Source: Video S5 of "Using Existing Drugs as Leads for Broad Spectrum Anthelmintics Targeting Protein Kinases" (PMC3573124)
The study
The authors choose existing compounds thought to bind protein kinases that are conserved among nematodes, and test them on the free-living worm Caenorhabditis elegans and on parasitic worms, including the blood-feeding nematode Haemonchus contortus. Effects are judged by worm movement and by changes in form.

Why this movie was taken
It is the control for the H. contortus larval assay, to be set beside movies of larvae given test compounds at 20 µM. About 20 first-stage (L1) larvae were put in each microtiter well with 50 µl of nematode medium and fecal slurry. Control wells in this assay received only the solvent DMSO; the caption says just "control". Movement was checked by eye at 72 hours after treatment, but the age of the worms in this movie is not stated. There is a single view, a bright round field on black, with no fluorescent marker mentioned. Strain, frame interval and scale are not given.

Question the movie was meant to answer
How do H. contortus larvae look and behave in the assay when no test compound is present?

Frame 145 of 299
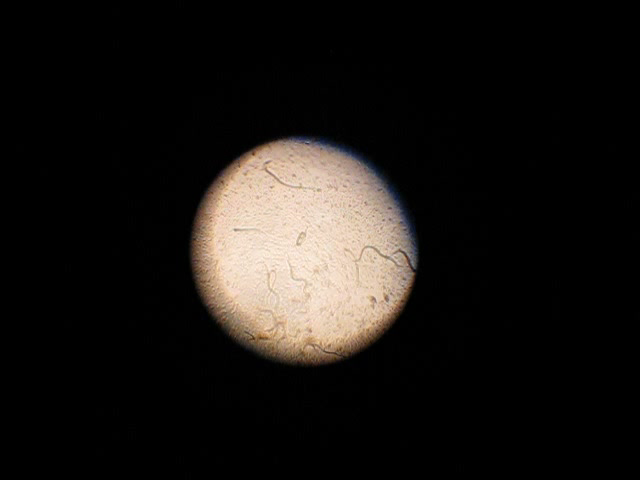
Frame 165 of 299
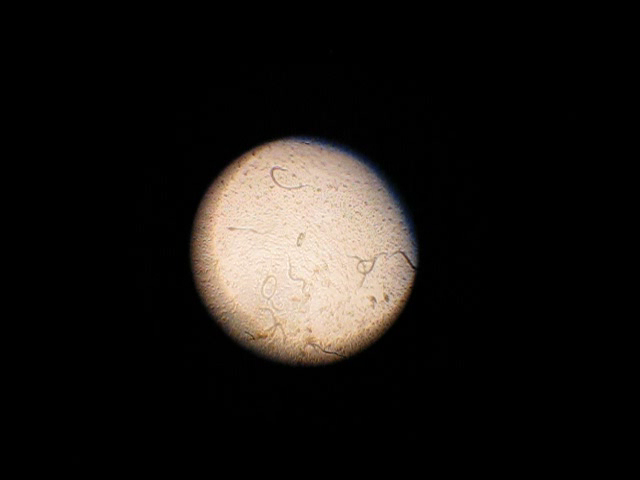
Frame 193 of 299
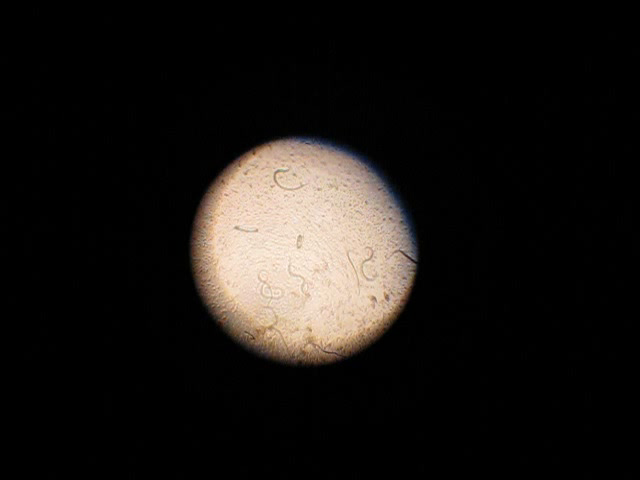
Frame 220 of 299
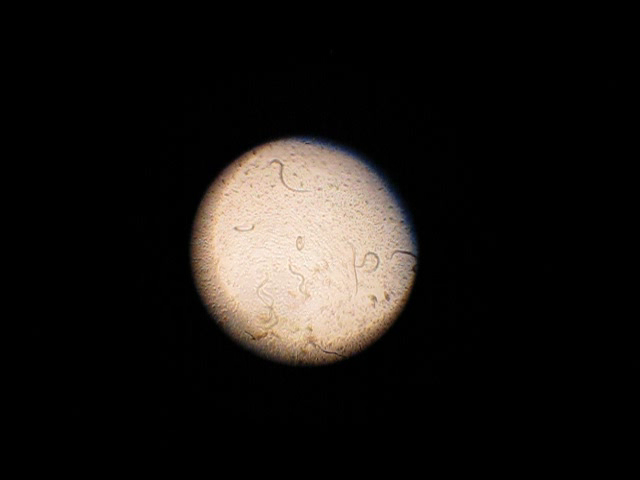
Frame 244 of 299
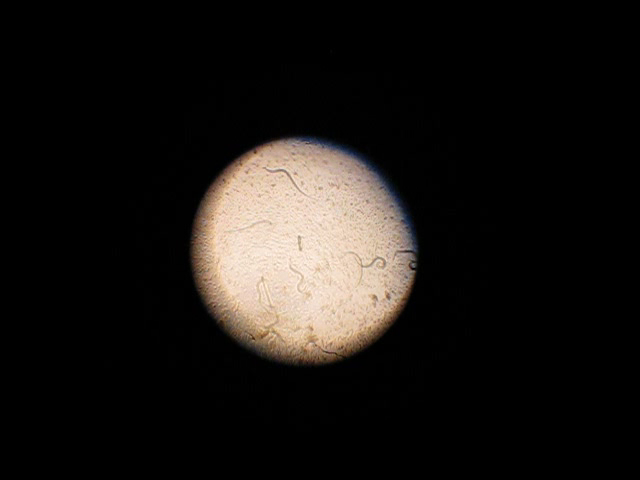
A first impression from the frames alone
Wave direction switches in mid-bout and the new direction appears to persist. Seen: through about frame 137 the bends form at the blunt end and pass to the taper. From 145 to 165 the crest moves toward the blunt end, which draws back while the tapered end curls into a loop. Later bends start at the end that advances toward the larva below. Known: C. elegans uses different motor neurons for forward and backward waves. Inference: this untreated parasite larva may switch between comparable programs and keep the new one for many frames, longer than a brief withdrawal. The background does not mention this. It matters because an eye score of 'moving' would miss a loss of one direction.

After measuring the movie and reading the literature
Untreated parasite larva backs up, then coils
One untreated Haemonchus larva stops sending bends from its blunt (probably head) end, backs up along its own body track for a little over one body length, and then curls its blunt end tightly, resembling the long reversal and turn known from C. elegans; one drug-treated larva does much the same.

One untreated larva changes direction, and the change can be measured. What cannot be tested here should be said first: the head is not resolved, no trigger is recorded, no neurons are seen, and frames cannot be turned into seconds.

I traced the midline in 67 frames. Up to about frame 120, bends arise at the blunt end and run to the taper, at +0.0125 body lengths per frame. The wave stalls near 125, and from about 132 to 248 at least three bends run the other way, at -0.0186, -0.0111 and -0.0087 in successive windows. Bootstrap intervals exclude zero and the signs survive 1 px tracing error.

This is more than a tail curl. The tapered end curls under, passes over the body's own loop by frame 183 and then leads to the left, while the blunt end follows. The body slides about 1.3 body lengths along its own track. During the earlier waves no such slide was found, so the larva mostly beat in place. Confusion of ends is unlikely: the wave is already reversed in 132-167, when both ends can mostly be seen. The darkness check of the ends was inconclusive.

The state is not permanent. Wave speed is about zero near 253, and the blunt end then winds into a coil.

The count is small. Of two control larvae traced, one backed up; the other, at the top, showed weak waves toward the taper and no backward bout. In the compound 8 movie, the one larva traced backs up in frames 8-59, at -0.0101 body lengths per frame and about 0.65 body length, with the new tip and the old strand both visible at the crossing. It then coils its blunt end and leaves forward through the loop, judged by eye. Larvae with compounds 5 and 6 hardly move.

The simplest reading is a long reversal followed by an omega-like coil. In C. elegans, long reversals average over one body length and often precede omega turns; Strongyloides infective larvae have also been scored for reversals. Blunt end as head rests on usual larval shape. Shared circuitry is inference.

The paper scores motility only; the passages found and the figures opened do not show direction, and Fig. S4 was unavailable. A pooled score would not separate directions, but nothing here shows a compound removing one: the traced compound 8 larva seems to retain both. The finding is real but ordinary for a nematode, a new case of a known behaviour.

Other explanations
1) Ends confused at the crossing (0.05). For: the darkness check was inconclusive, and at 184-206 the taper third is the darker (0.132 v 0.088). Against: the wave is already reversed in 132-167, largely before the crossing; the tip bar is continuous through 157-183; in the compound 8 larva the new tip and the old strand are seen together in frames 33-41.
2) Local tail curl (below 0.03). Against: bands cross the full body.
3) Blunt end is the tail (0.12). For: track-following occurs only in the second phase, as forward crawling might look, while the first phase slips. Against: fine taper, and blunt-end coiling. A direction switch remains either way.
4) Drag or flow (0.05). Against: fixed background and deep travelling bends. Contact could still be the trigger.
5) Tracing error from out-of-plane ends: traced length varies 44-65 px to frame 246 and 32-38 px from 250; it limits precision, but 1 px jitter does not change signs.

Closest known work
Nearest opened: PMC8570696 (by keyword). C. elegans spontaneously cycles runs, reversals and turns; long reversals average >1 body length and are more often followed by omega turns than short ones. Same: switch, length, later deep turn. Different: species, many animals on plates, known neurons.
PMC12350745 (opened): Strongyloides stercoralis infective larvae scored for backward movement of 1 s or more after pushing on skin. Same: reversal in a parasitic nematode larva. Different: species, stage, setting.
PMC5708605 (opened): H. contortus infective larvae olfaction; no hit for 'revers' or 'backward'.
PMC2373883, PMC9718391: search results only.
Left as new: a midline record of it in H. contortus larvae (one control, one treated). Ten title/abstract searches found none, which is weak evidence of absence.

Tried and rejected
End darkness as identity check: inconclusive. Frame-to-frame curvature correlation: noisy, replaced by structure tensor. Second control larva (top), frames 31-241 at 10-frame steps: +0.0047 body lengths/frame, toward the taper, but weak, since jittered values 0.0026-0.0041 overlap the shuffled range -0.0026 to 0.0034; no backward bout visible. Its slide was -22 px, toward the blunt end. Left control larva: coils and turns end-on, not scoreable. Frames after 266 not traced: blunt end hidden in coil. Compounds 5 and 6: 62 and 14 px changed by >25 grey levels, against 13580 in control and 3850 with compound 8. No frame rate in decoded folders. The 24 compound 8 midlines and the top larva's are spline fits to hand points without ridge refinement, and some overlays sit beside the body.

